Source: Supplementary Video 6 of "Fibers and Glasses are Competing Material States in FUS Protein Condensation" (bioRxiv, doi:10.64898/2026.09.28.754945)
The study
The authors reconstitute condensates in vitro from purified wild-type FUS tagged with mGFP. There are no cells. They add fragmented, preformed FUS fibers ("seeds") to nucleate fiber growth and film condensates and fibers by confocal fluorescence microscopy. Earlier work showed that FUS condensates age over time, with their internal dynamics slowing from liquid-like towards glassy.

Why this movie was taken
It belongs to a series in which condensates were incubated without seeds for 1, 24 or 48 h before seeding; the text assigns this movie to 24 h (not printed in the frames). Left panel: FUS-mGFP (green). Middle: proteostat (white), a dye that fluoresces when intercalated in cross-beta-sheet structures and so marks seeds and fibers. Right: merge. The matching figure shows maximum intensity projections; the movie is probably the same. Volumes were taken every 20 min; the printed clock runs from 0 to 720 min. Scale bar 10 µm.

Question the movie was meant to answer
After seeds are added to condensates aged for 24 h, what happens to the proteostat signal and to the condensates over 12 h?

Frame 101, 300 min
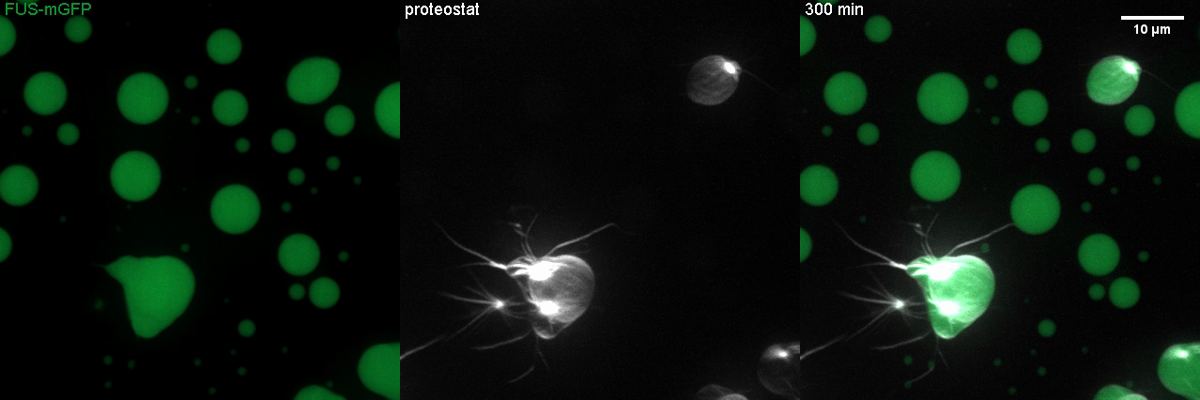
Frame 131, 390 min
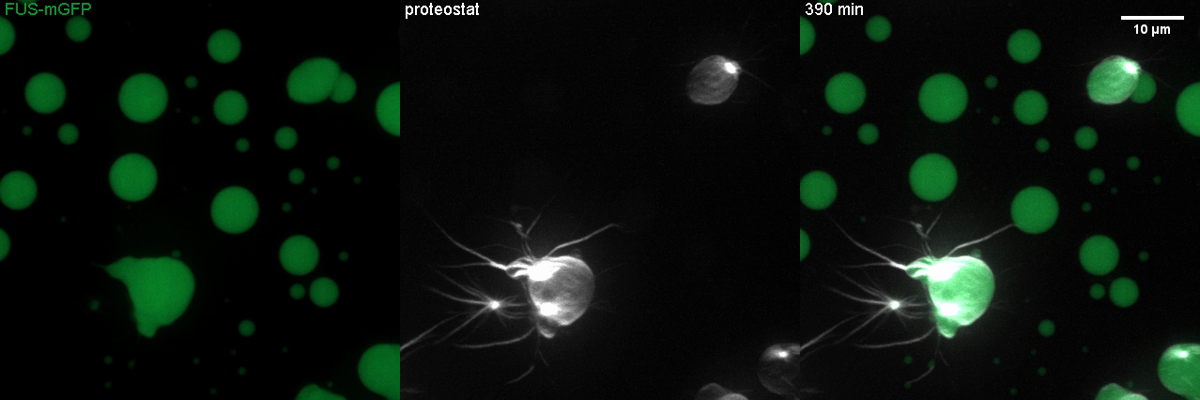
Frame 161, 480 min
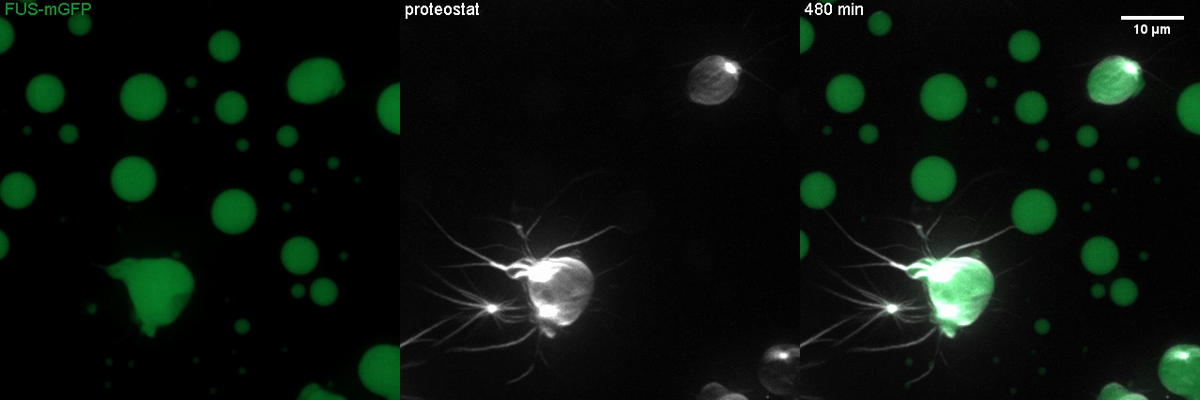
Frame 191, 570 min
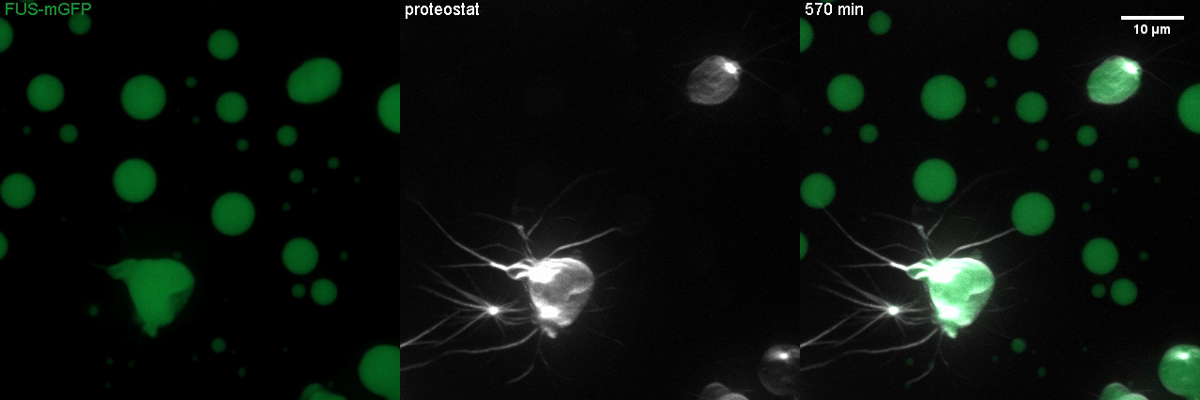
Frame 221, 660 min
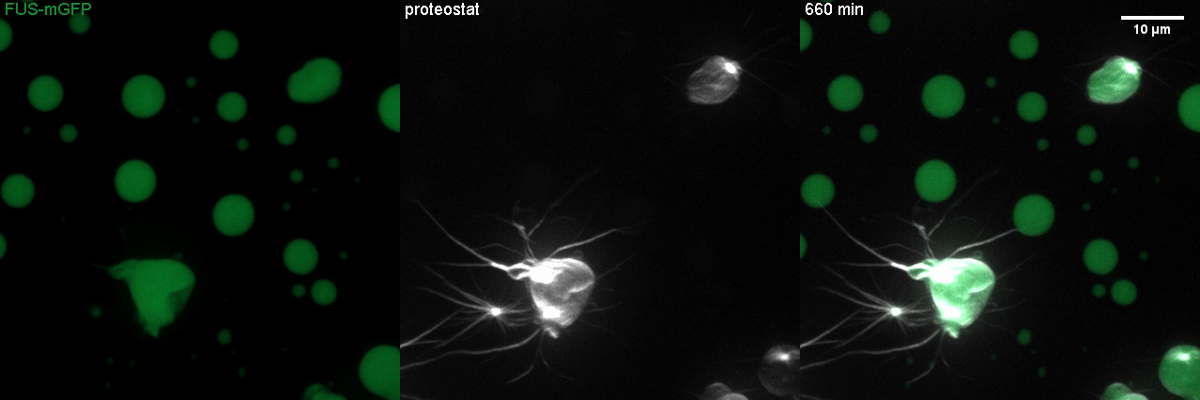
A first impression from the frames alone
Condensate held on a fiber tip for about 8 h without conversion or absorption. Seen: between 225 and 240 min the condensate shifts onto the tip, then stays round and nearly dark in proteostat until 720 min. Others held later on tips also stay dark. Established knowledge: amyloid-like fiber ends normally template incoming protein, and early seeds in this movie filled condensates with signal within about 15-60 min. Inference: contact is adhesive but not templating. The tip may be inactive or may not cross the interface, the aged surface may resist entry, or the touching part may be a fiber side. This separates capture from conversion, which the simple seeding picture joins.

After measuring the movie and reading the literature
Fiber-held FUS droplets stay mostly unconverted for hours
A FUS protein droplet jumped onto the end of a growing amyloid-like fiber and stayed attached for eight hours without filling with fiber dye, although a thin dye-positive strand did extend past the contact into its outline, and it shrank just like untouched neighbors.

The test that matters most, a z-stack at the contact, cannot be run: the movie is probably a projection. The claim is limited to two tip-held droplets here and one in the 1 h movie.

One unseeded FUS droplet is caught by a fiber growing out of a seeded body and stays to the end. The capture is real: still until 225 min, one 1.8 µm jump by 240 min, the fiber swinging with it; no other of 10 long tracks steps more than 2.4 px against its 11.4. A second droplet, at left, meets a tip at about 390-480 min.

The reader called such droplets nearly dark and unconverted. For the bulk this holds in 2 of 2. The main droplet's center goes from 7.1 to 9.4 while an untouched neighbor goes from 7.8 to 10.1, and its radius falls to 0.67 of the start, like neighbors of similar size. The left one goes from 6.6 to 7.6; its shrinkage could not be tested.

At the contact it fails in 2 of 2. A thin strand appears inside the projected outline, from 270 min in the main droplet and 480 min in the left one, far above four untouched droplets. That meets the reader's own refutation test, a weak local increase at higher gain, so 'adhesive but not templating' is too strong. In the main droplet the strand bends with the outline at first; later parts cross inside, and at left it points inward. Surface growth, entry and overlap all remain possible.

In the 1 h movie one tip-held droplet also stays dim and shrinks like a free one, though it deforms strongly, and another fiber loops around a small droplet. This argues against 24 h aging being required, but that droplet had also aged for hours. The 48 h case could not be measured. One droplet absorbed by a seeded body does become dye-positive (8 to 44, later 150), partly by overlap, so dose of fiber surface may matter (inference).

The best account is adhesion without bulk conversion, which the paper states for populations: seeds on surfaces, shells, tips elongating from dilute protein, equal relative shrinkage, no interconversion. Fig. 4d marks both droplets as 'maintained'. Interface-first fibril formation is known for hnRNPA1. Left as new are tip capture and the strand beyond it, a small addition on few droplets whose mechanism is untested.

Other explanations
(1) Tip adhesive but inactive (first reader): against, strand past the contact in 2 of 2 here; for, straight-line reach rose about 3.5 µm/h before contact then stays mostly 12-15 µm from 270 to 660 min, though bulk proteostat also levels off (Fig. 4c) and reach ignores curvature. 0.15. 
(2) Aged, glassy surface resists conversion: the single Video 5 droplet also stays undyed, but was over 5 h into imaging plus 1 h old and the authors infer aging in situ; cannot be excluded as a contributor, 0.3. 
(3) Fiber enters the droplet and grows weakly inside: for, strand parts inside the outline and signal pointing inward at left; against, bending along the edge at 270 min. 0.25. 
(4) Overlap in depth: droplet held only by appearance, 0.05 for the main one (shared jump, hours together), about 0.2 for the left one; strand merely above or below, 0.3. 
(5) Halo of the bright body: below 0.05 (sharp strand, absent in 4 of 4 controls). 
(6) Low dose, few ends on one tip, and late protein depletion: untested, plausible contributor, 0.4. These overlap and need not sum to 1.

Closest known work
Nearest: the source preprint 10.64898/2026.09.28.754945 (opened): same conclusion for populations; left as new is only the tip-held case and the strand. Nearest other paper: PMC10533390, hnRNPA1 LCD (opened, passages): fibrils form at the droplet interface rather than homogeneously inside and can grow from dilute monomer or dissolving droplets; spontaneous, no captured droplet. PMC13684751 (opened, passages): multi-component condensates suppress fibrils, more when viscoelastic; no tip contact in the passages read. Openings only, not opened: PMC11288893 (beta-sheet at the surface of aging FUS droplets), PMC13308056 (condensates bundle microtubules by capillary forces), PMC9881004 (TIA1 droplet aging and seeded fibrils).

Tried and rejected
Repeated frames: 49 distinct images used. Gradual drift: rejected. Halo: sector controls, kymograph, four more control series. Rising center signal as conversion: rejected, also in untouched droplets. Faster shrinkage on the fiber: not found. Deformation of the main droplet as a sign of pulling: rejected, controls reach the same eccentricity. Growth arrest after contact: tip tracking is unreliable (misdetections, curved path). Video 7 measurement: failed, the segmentation merged droplet and seed mass. Video 5 tracking after 640 min: threshold and display change, not used. Left droplet radius: cut by the frame edge until about 600 min, so its shrinkage was not tested. The first reader's 15-60 min filling time was not remeasured.

